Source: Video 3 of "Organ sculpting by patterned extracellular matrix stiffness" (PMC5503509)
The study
The authors ask what mechanical properties shape the follicle, a germline cyst enclosed by an epithelium and an outer basement membrane. They measure basement membrane stiffness and manipulate its components genetically.

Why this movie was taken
It is an osmotic challenge. Dissected live follicles are stuck to a glass-bottomed dish and the medium is replaced with distilled water, which enters the follicles. Greyscale transmitted-light-type images, 10x objective, no fluorescent marker evident. Top row: WT; tj>Ehbp1-OE (EHBP1 overexpressed throughout the epithelium); mir>Col IV-KD (Collagen IV depleted in central follicle cells). Bottom row: fat2-KO (null for an atypical cadherin); fru>Ehbp1-OE (EHBP1 overexpressed in terminal regions); a text panel. Each panel holds follicles of several sizes. Printed clocks run from 0 to 30 min; images were taken every 15 or 30 s. A black panel has no image at that time. No scale given.

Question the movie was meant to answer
For each genotype, do follicles change shape or burst in water, and if so when and where?

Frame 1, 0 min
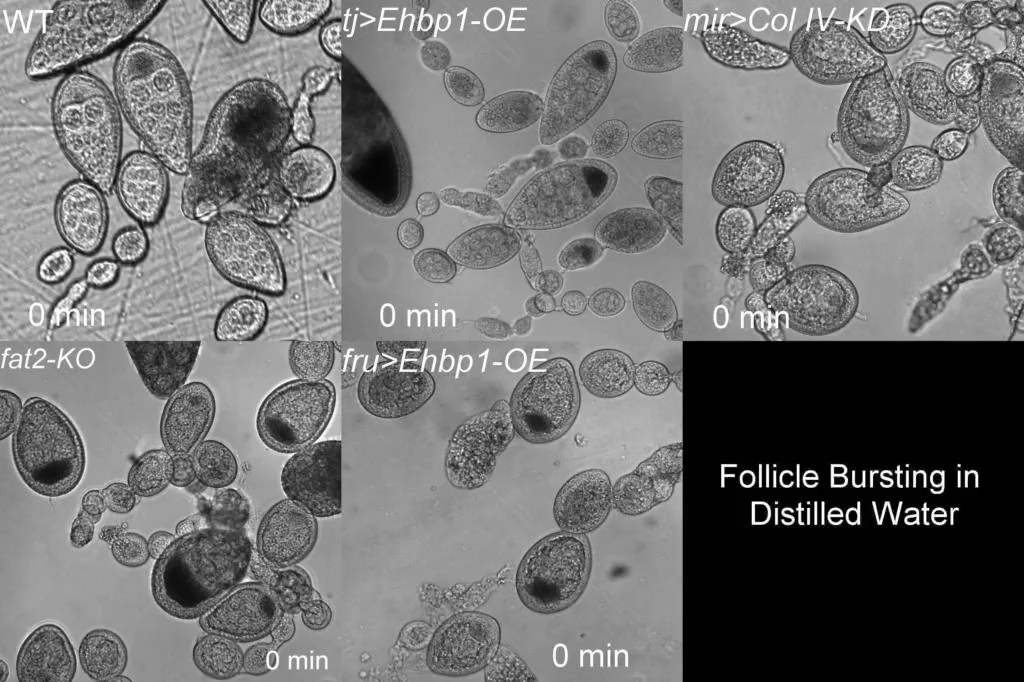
Each follicle is a pressurised vessel: fifteen nurse cells and an oocyte, wrapped in a one-cell-thick follicular epithelium and an outer basement membrane rich in Collagen IV. The follicles sit in strings of increasing age. The older ones show a dark wedge of yolk in the oocyte, which marks the posterior, while round nurse cell nuclei stand out in the wild type. As follicles grow, they normally lengthen along the anterior-posterior axis, and other work indicates that the basement membrane helps by resisting widening. EHBP1 is known to promote the formation of basement membrane fibrils, and Fat2 is needed for the epithelial migration that rotates the follicle and aligns them.

Distilled water should enter by osmosis, swell the cells and load this wall, so where a follicle bulges or splits should reveal where it is weakest, though germline swelling and epithelial strength also contribute.

At 0 min most follicles are intact, with smooth, continuous outlines and a clear epithelial rim. Shape already differs: wild-type and tj>Ehbp1-OE follicles are long and tapered, whereas many larger fat2-KO, fru>Ehbp1-OE and Col IV-depleted follicles are broader. A few ragged or granular masses, including one in wild type, were probably damaged in dissection and should not count as osmotic bursts.

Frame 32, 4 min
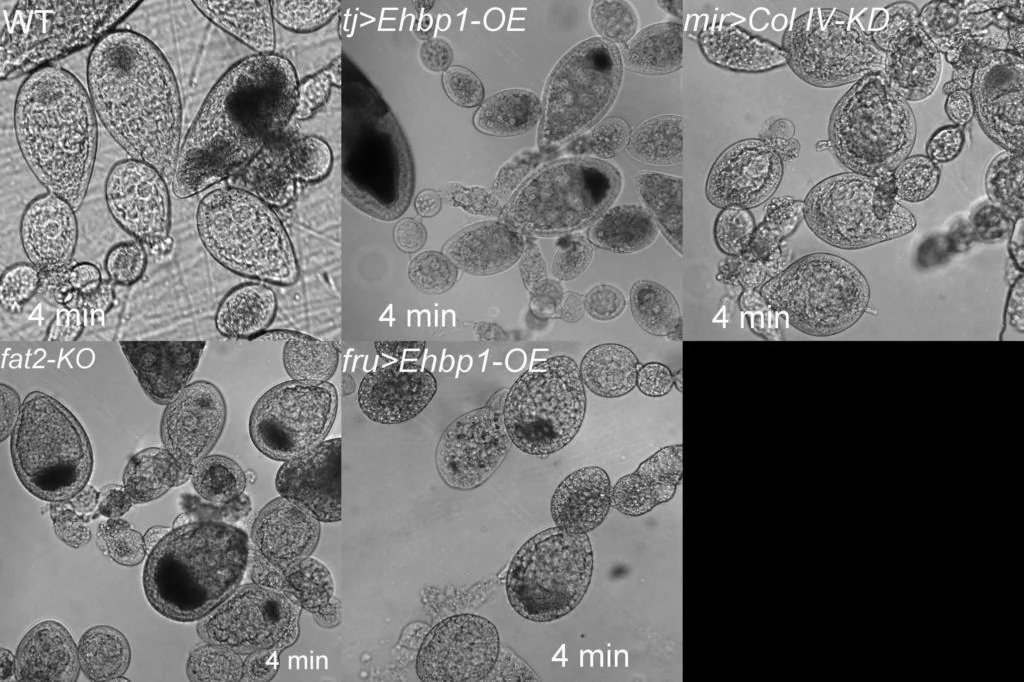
Water is entering every genotype, and the vessels inflate before most of them fail. Large wild-type follicles enlarge yet stay tapered, and those of tj>Ehbp1-OE gain width with little added length. Wild-type nurse cell nuclei lose their crisp outlines and the germline turns granular, probably because dilution lowers optical contrast and membranes begin to break down. In fru>Ehbp1-OE the germline coarsens and compact yolk spreads inside walls that hold; one granular mass there inflates within a smooth envelope.

The first failures strike young follicles. At about 2 min a wild-type follicle splits at its stalk-side pole, facing its younger neighbours, and granular material and blebs spill out while its nurse cell nuclei draw together, as expected when pressure is released. By 4 min a second wild-type follicle blebs at its own stalk-side pole. A Col IV-depleted follicle pushes out a rounded bleb near one end from about 1 min, then a growing cluster, and its germline pulls away from the epithelium. Several young fat2-KO follicles become ragged. In tj>Ehbp1-OE, one small follicle with a dark interior pushes a dark lump past its outline from about 2 min, possibly a local leak. The larger follicles keep continuous outlines.

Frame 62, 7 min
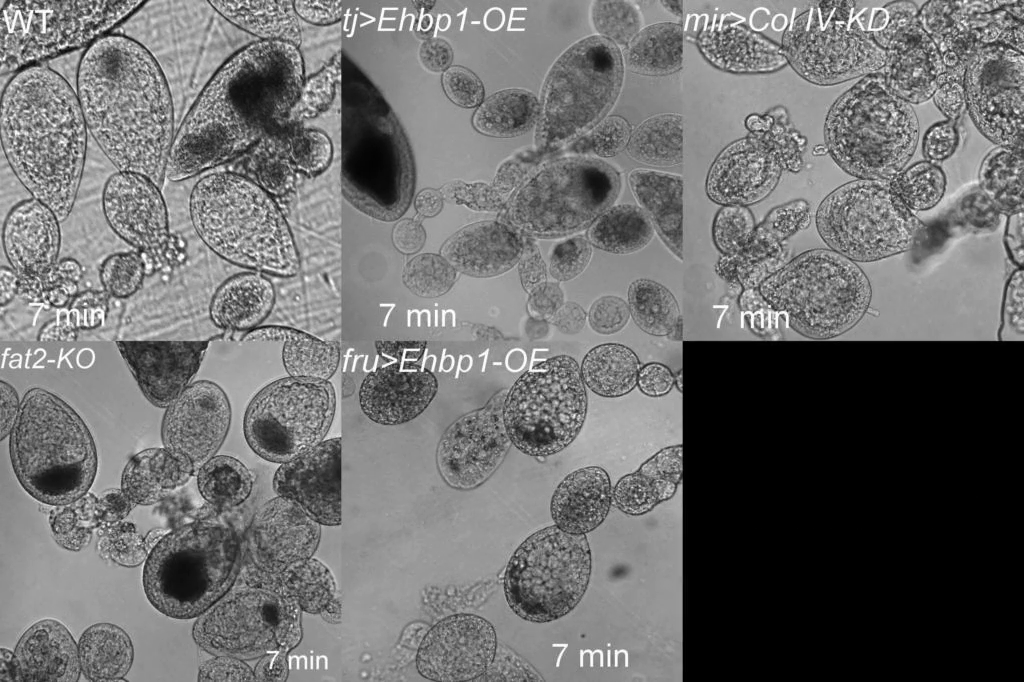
The wall now gives way in a large follicle. In fat2-KO, the biggest yolky follicle stays taut until about 7 min, then fails within roughly one imaging interval: cloudy material appears beside its yolk-free, anterior end, the body narrows, and the yolk rounds up and shifts forward. So sudden a change fits a pressurised vessel tearing and expelling germline cytoplasm, probably near the anterior pole.

Smaller follicles leak more slowly. The wild-type leak that began near 4 min is confirmed: its blebs grow steadily into a cluster at the stalk-side pole while the follicle shortens and its nuclei fade. The wild-type follicle that split at 2 min stays open at the same kind of site. The Col IV-depleted follicle keeps extruding material from the same end.

Large wild-type follicles keep swelling but stay tapered and closed, whereas large Col IV-depleted ones become rounder, as expected if their central wall yields more easily. In fru>Ehbp1-OE, the germline coarsens into large vesicle-like droplets inside intact outlines. The larger tj>Ehbp1-OE follicles are reaching a plateau: they have widened by roughly a quarter to a third but hardly lengthened, so their wall did yield sideways yet holds without tearing.

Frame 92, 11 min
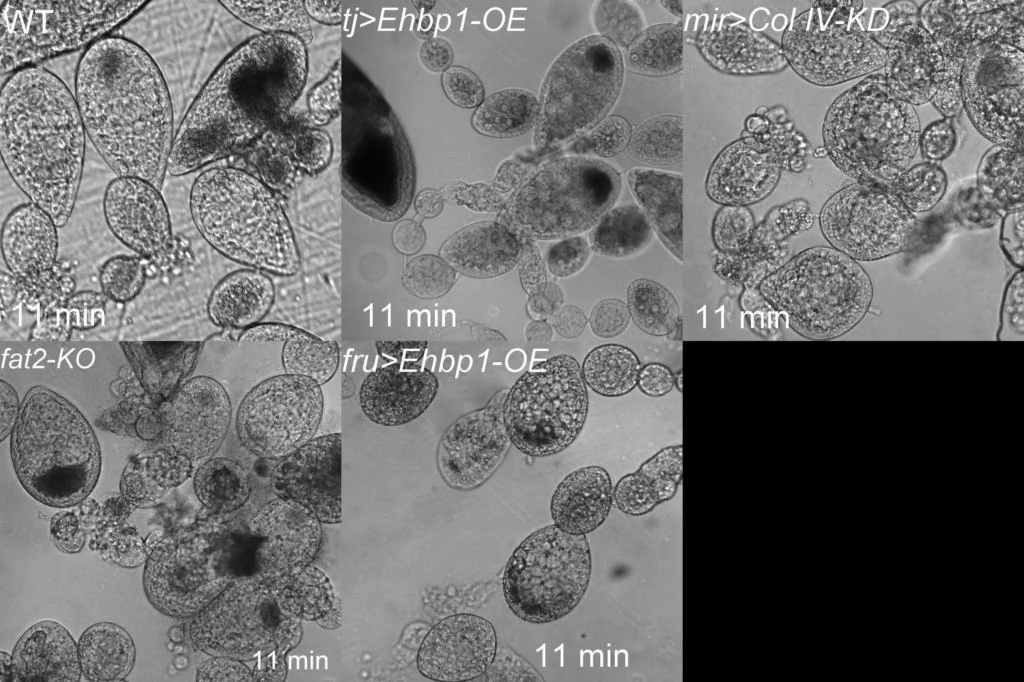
The fat2-KO wall continues to fail, and the follicle already torn at 7 min now empties. Its yolk streams out through the opening at the end opposite the oocyte, mostly by 9 min, and then sits outside as a dark clump beside a pale, rounded epithelial shell. The oocyte contents must therefore have crossed the nurse cell region, so internal membranes had probably broken too.

A second large fat2-KO follicle, only partly in view, ejects a cloudy plume near its tapered end at about 8 min, followed by rounded bodies, probably nurse cell nuclei or swollen vesicles. A third bursts just after 10 min by a different route. Within one imaging interval its compact yolk vanishes, a dark plume appears just outside the wall beside the oocyte end, and the follicle shrinks slightly; the plume then fades to a small rounded dark body. The tear probably lies to one side of the posterior pole, so yolk left directly rather than crossing the nurse cells, and fat2-KO failures are not confined to the tapered end.

Large follicles of the other genotypes stay closed, with little further change. One large Col IV-depleted follicle is now almost circular, about a third wider than at the start but scarcely longer. The wild-type and Col IV-depleted leaks have slowed, as expected once pressure falls.

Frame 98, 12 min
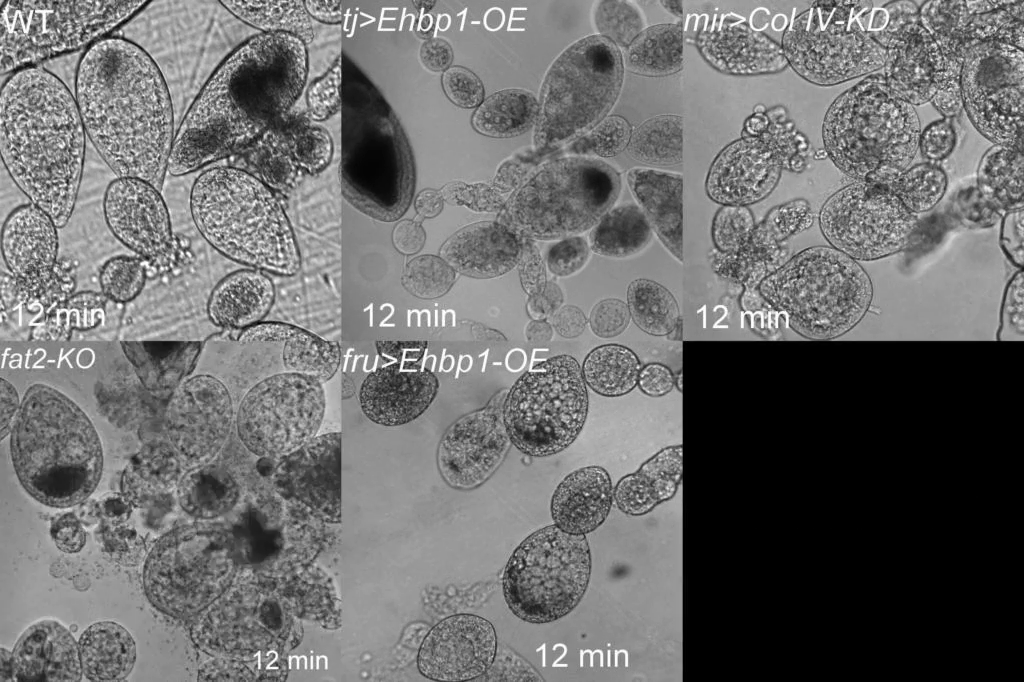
The fat2-KO follicles look abruptly different between 11 and 12 min, but probably not through osmotic swelling. For part of this minute their image shows only an empty, unfocused field, and when they return every follicle is affected at once: edges are soft, the germline appears as dark clumps and pale patches, and fine debris is scattered around the cluster. Bursting should strike follicles one by one, so a shared disturbance such as moving the dish, refocusing or adding fluid is more likely. Soft focus alone can turn fine granules into clumps, so I would not read that texture as germline biology. The scattered debris and displaced vesicles do suggest that fluid moved.

The large intact yolky fat2-KO follicle keeps a smooth wall and compact posterior yolk, so its envelope still holds. Young follicles that had already failed lose many of their rounded vesicles, leaving small dark remnants. No new tear can be timed.

The other genotypes, which were imaged without interruption, barely change. Wild-type and Col IV-depleted blebs no longer grow visibly, and the larger tj>Ehbp1-OE and fru>Ehbp1-OE outlines remain closed, consistent with swelling having slowed.

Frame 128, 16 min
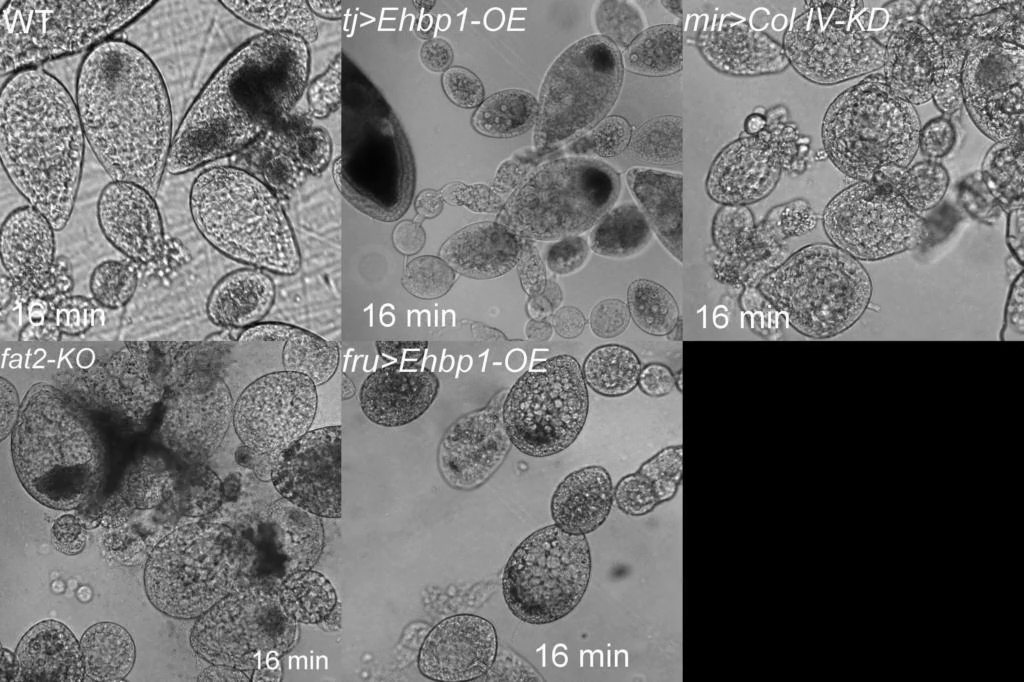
The second large fat2-KO follicle to fail, which released a plume at 8 min, now loses its yolk as well. From about 13 min its dark yolk advances into the tapered end, only partly in view, and that tip becomes blunter, as if the weakened pole were being reloaded from behind. Near 15 min cloudy material escapes there again, and by 16 min dense yolk has burst out in dark branching streams across its neighbours. One follicle has therefore emptied in two stages several minutes apart, cytoplasm first and yolk later, as in the first large burst. Debris may have plugged the opening, or the yolk may have needed time to cross the nurse cell region, driven by residual pressure.

A smaller neighbour with a dark, compact interior reorganises abruptly at about 13 min; dark material gathers at one edge and then grows into a rounded mass just outside, a slower leak.

The other large yolky fat2-KO follicle stays closed and looks slightly fuller. Most fat2-KO germlines show a fine granular texture again, so the shared change at 12 min was transient.

The other genotypes barely change and show no new rupture.

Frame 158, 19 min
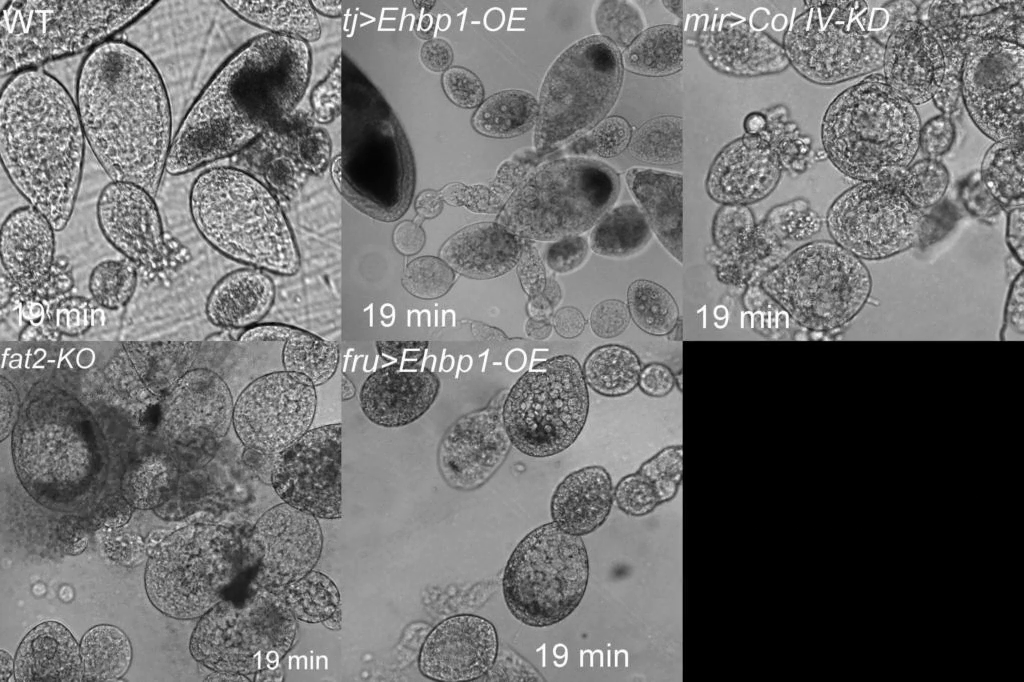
The Col IV-depleted wall now tears. A large follicle that had swollen broad bursts at about 18 min, within one imaging interval: its smooth outline breaks midway along one flank, bright rounded material appears just outside, and the germline behind it shifts toward the gap. The break lies away from both the tapered and the rounded ends, in the central zone where Collagen IV was depleted, so the same region probably both yields and fails there. Blebs collect along that flank by 19 min, while the rest of the follicle keeps its shape.

In fat2-KO, the yolk expelled at 16 min is breaking up. Dense streams loosen into a granular haze over neighbouring follicles, first quickly, suggesting residual outflow or stirring, then slowly by drift and settling. The adjacent yolky follicle keeps a continuous wall, but its compact yolk becomes hard to separate from a dark crescent around a pale centre; either yolk is spreading inside or haze is collecting around it. The older ejected clump shifts abruptly near 18 min, probably passive displacement.

Large wild-type and tj>Ehbp1-OE follicles stay closed. In fru>Ehbp1-OE, some germline droplets become less distinct inside closed outlines, suggesting internal breakdown without wall failure.

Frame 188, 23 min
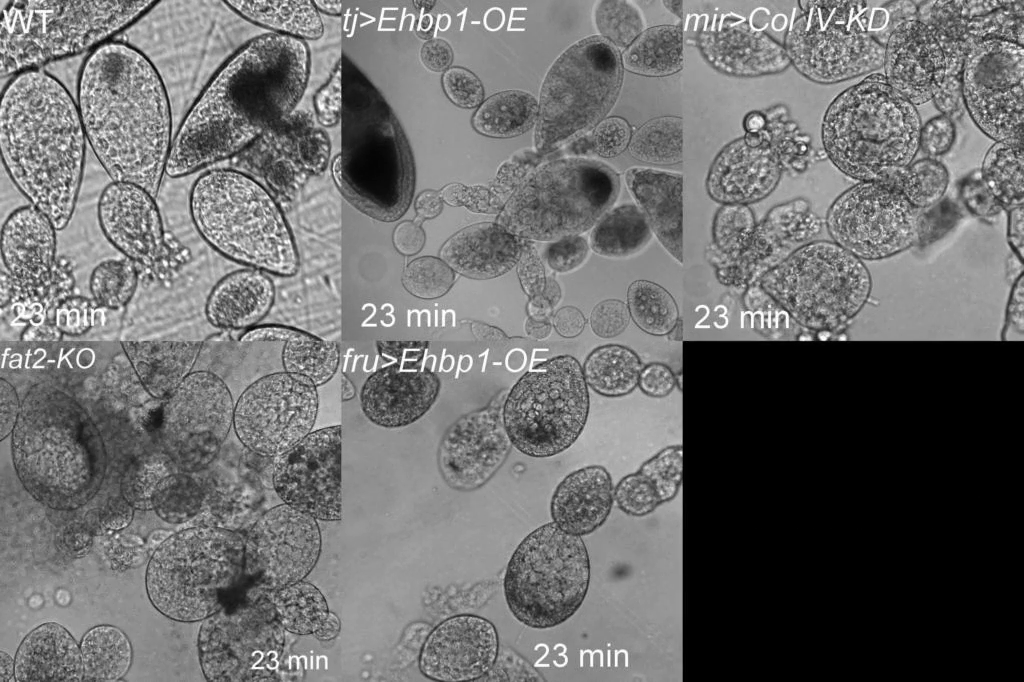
Pressure release slows, and no new large follicle plainly bursts in these four minutes. The Col IV-depleted follicle torn at 18 min keeps its blebs along the open flank, and its outline does not collapse, so most of its contents stay inside, perhaps because debris plugs the tear or little pressure remains.

In fat2-KO, a smaller yolky follicle below the old yolk clump abruptly changes shape at about 20 min: it narrows and reorients, and its already blurred yolk thins to a faint smear near one end. It may have lost contents through an unseen tear, or simply been released from its neighbours, since no plume is visible. The expelled haze thins as granules drift away, settle or dissolve. Two rounded bodies, faintly outlined at 19 min, become distinct within it; they are probably small follicles uncovered by the clearing haze, not newly expelled.

The large closed fat2-KO follicle keeps a continuous outline, but the dark band around its pale interior fades to a short streak along one side. This supports haze outside as the source of much of the earlier crescent, while the streak may be residual yolk.

Large wild-type follicles and those of both EHBP1-overexpressing genotypes stay closed.

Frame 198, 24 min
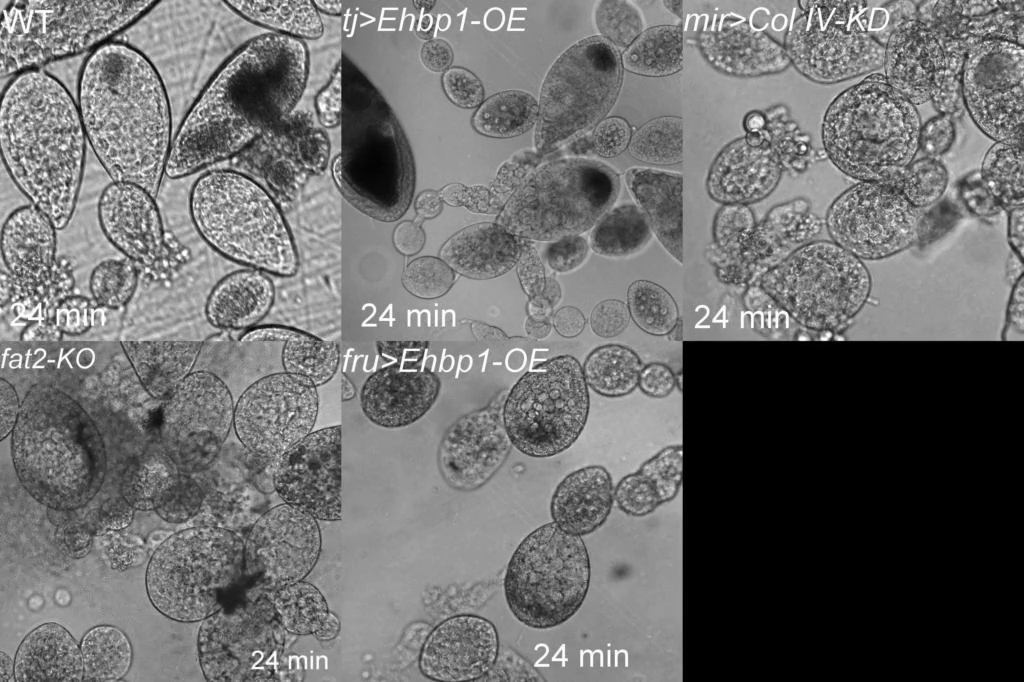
No genotype shows a new rupture or a measurable shape change over this minute, so the remaining walls are still holding their load, as expected if water entry has nearly stopped or slow leakage now balances it.

The only hint of change is in fat2-KO, where the expelled yolk haze thins a little further and the outline of the large closed follicle reads slightly more clearly, though a small focus shift could contribute. Its wall is continuous, and the dark streak keeps its place along one flank while the haze around it clears. That modestly favours residual yolk inside the follicle over haze outside, but this view cannot exclude material lying above or below it.

The older ejected yolk clumps stay compact and dark, so dense yolk disperses far more slowly than the loose granules. Old wild-type and Col IV-depleted blebs neither grow nor detach, suggesting that little pressure remains behind those leaks.

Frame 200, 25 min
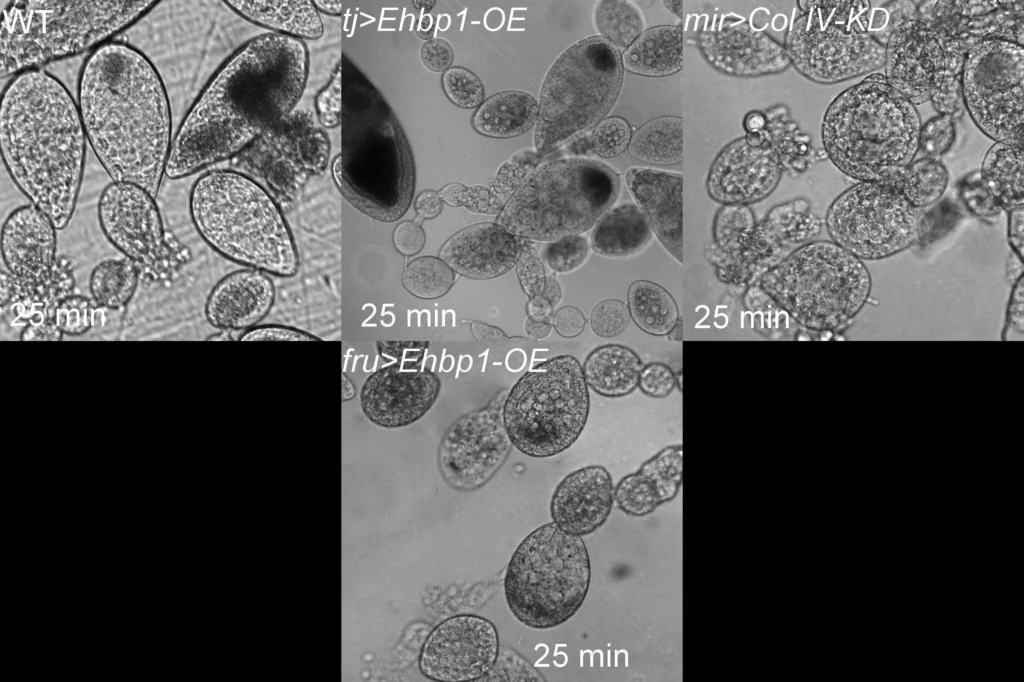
The follicles still in view show no new tear, bulge or leak in wild type, Col IV-depleted follicles or either EHBP1-overexpressing genotype. Large wild-type follicles stay tapered and Col IV-depleted ones stay broad or round, so each shape seems to have settled, probably because water entry has nearly stopped or slow leakage balances it. The blebs at the leaking wild-type poles neither grow nor detach, and the Col IV-depleted follicle torn along its flank keeps a cluster of blebs there without collapsing. The large fru>Ehbp1-OE follicles keep their droplet-filled germline inside closed outlines.

The fat2-KO follicles have no image at this time, so their disappearance is not a biological event. At 24 min the large closed follicle still had a continuous wall, and its later fate is unknown, as is whether the dark streak was residual yolk inside it. The fat2-KO bursts are therefore a minimum count. The other genotypes have now been followed longer without a comparable yolk-expelling burst, so a shorter watch cannot explain that difference, although few Col IV-depleted follicles here contain dense yolk to expel.

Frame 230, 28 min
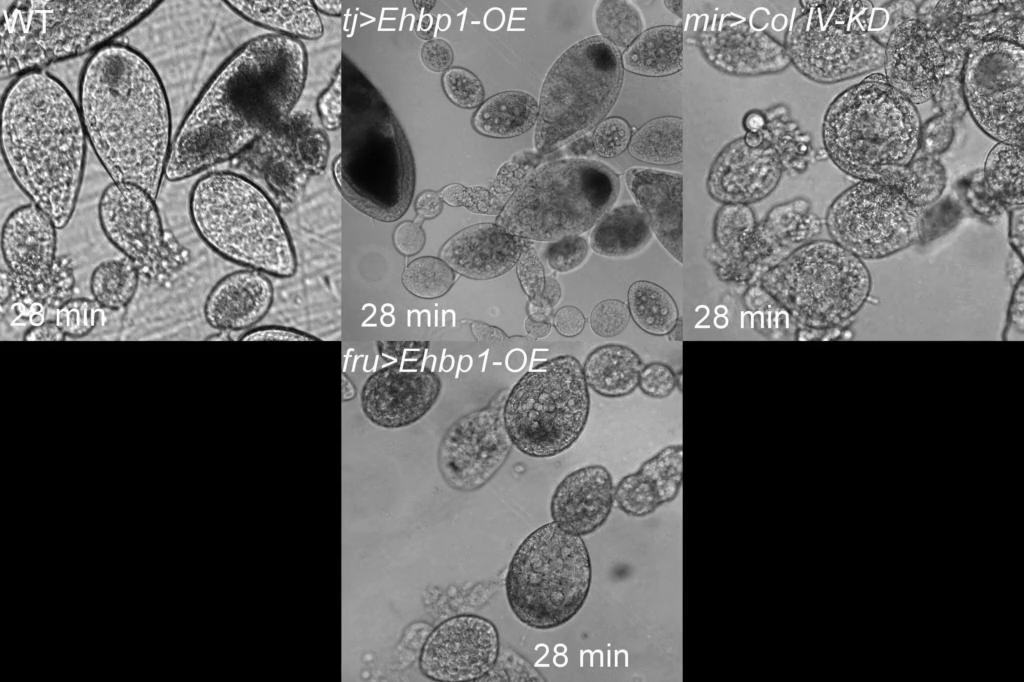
The follicles in the four genotypes still imaged do not visibly change over these three minutes: no new wall tears, no outline expands or collapses, and the old wild-type and Col IV-depleted blebs stay attached without growing. Swelling has therefore reached a lasting plateau in the closed follicles, probably because wall tension now offsets the remaining osmotic drive, or because ions and small solutes have leaked out and weakened that drive.

The Col IV-depleted follicles now show two outcomes of widening: the most rounded one remains closed in this view, while another keeps blebs at the tear midway along its flank. A wall that lets a follicle widen can thus also fail in its central zone, but widening alone does not guarantee a tear; compliance and bursting strength may be partly separate properties. In tj>Ehbp1-OE, the yolk is still a compact posterior mass, suggesting that these oocytes stay largely intact inside the wall. The fru>Ehbp1-OE germline, by contrast, remains coarse and droplet-filled inside closed outlines, so internal disruption alone does not open the envelope. Fat2-KO follicles still have no image.

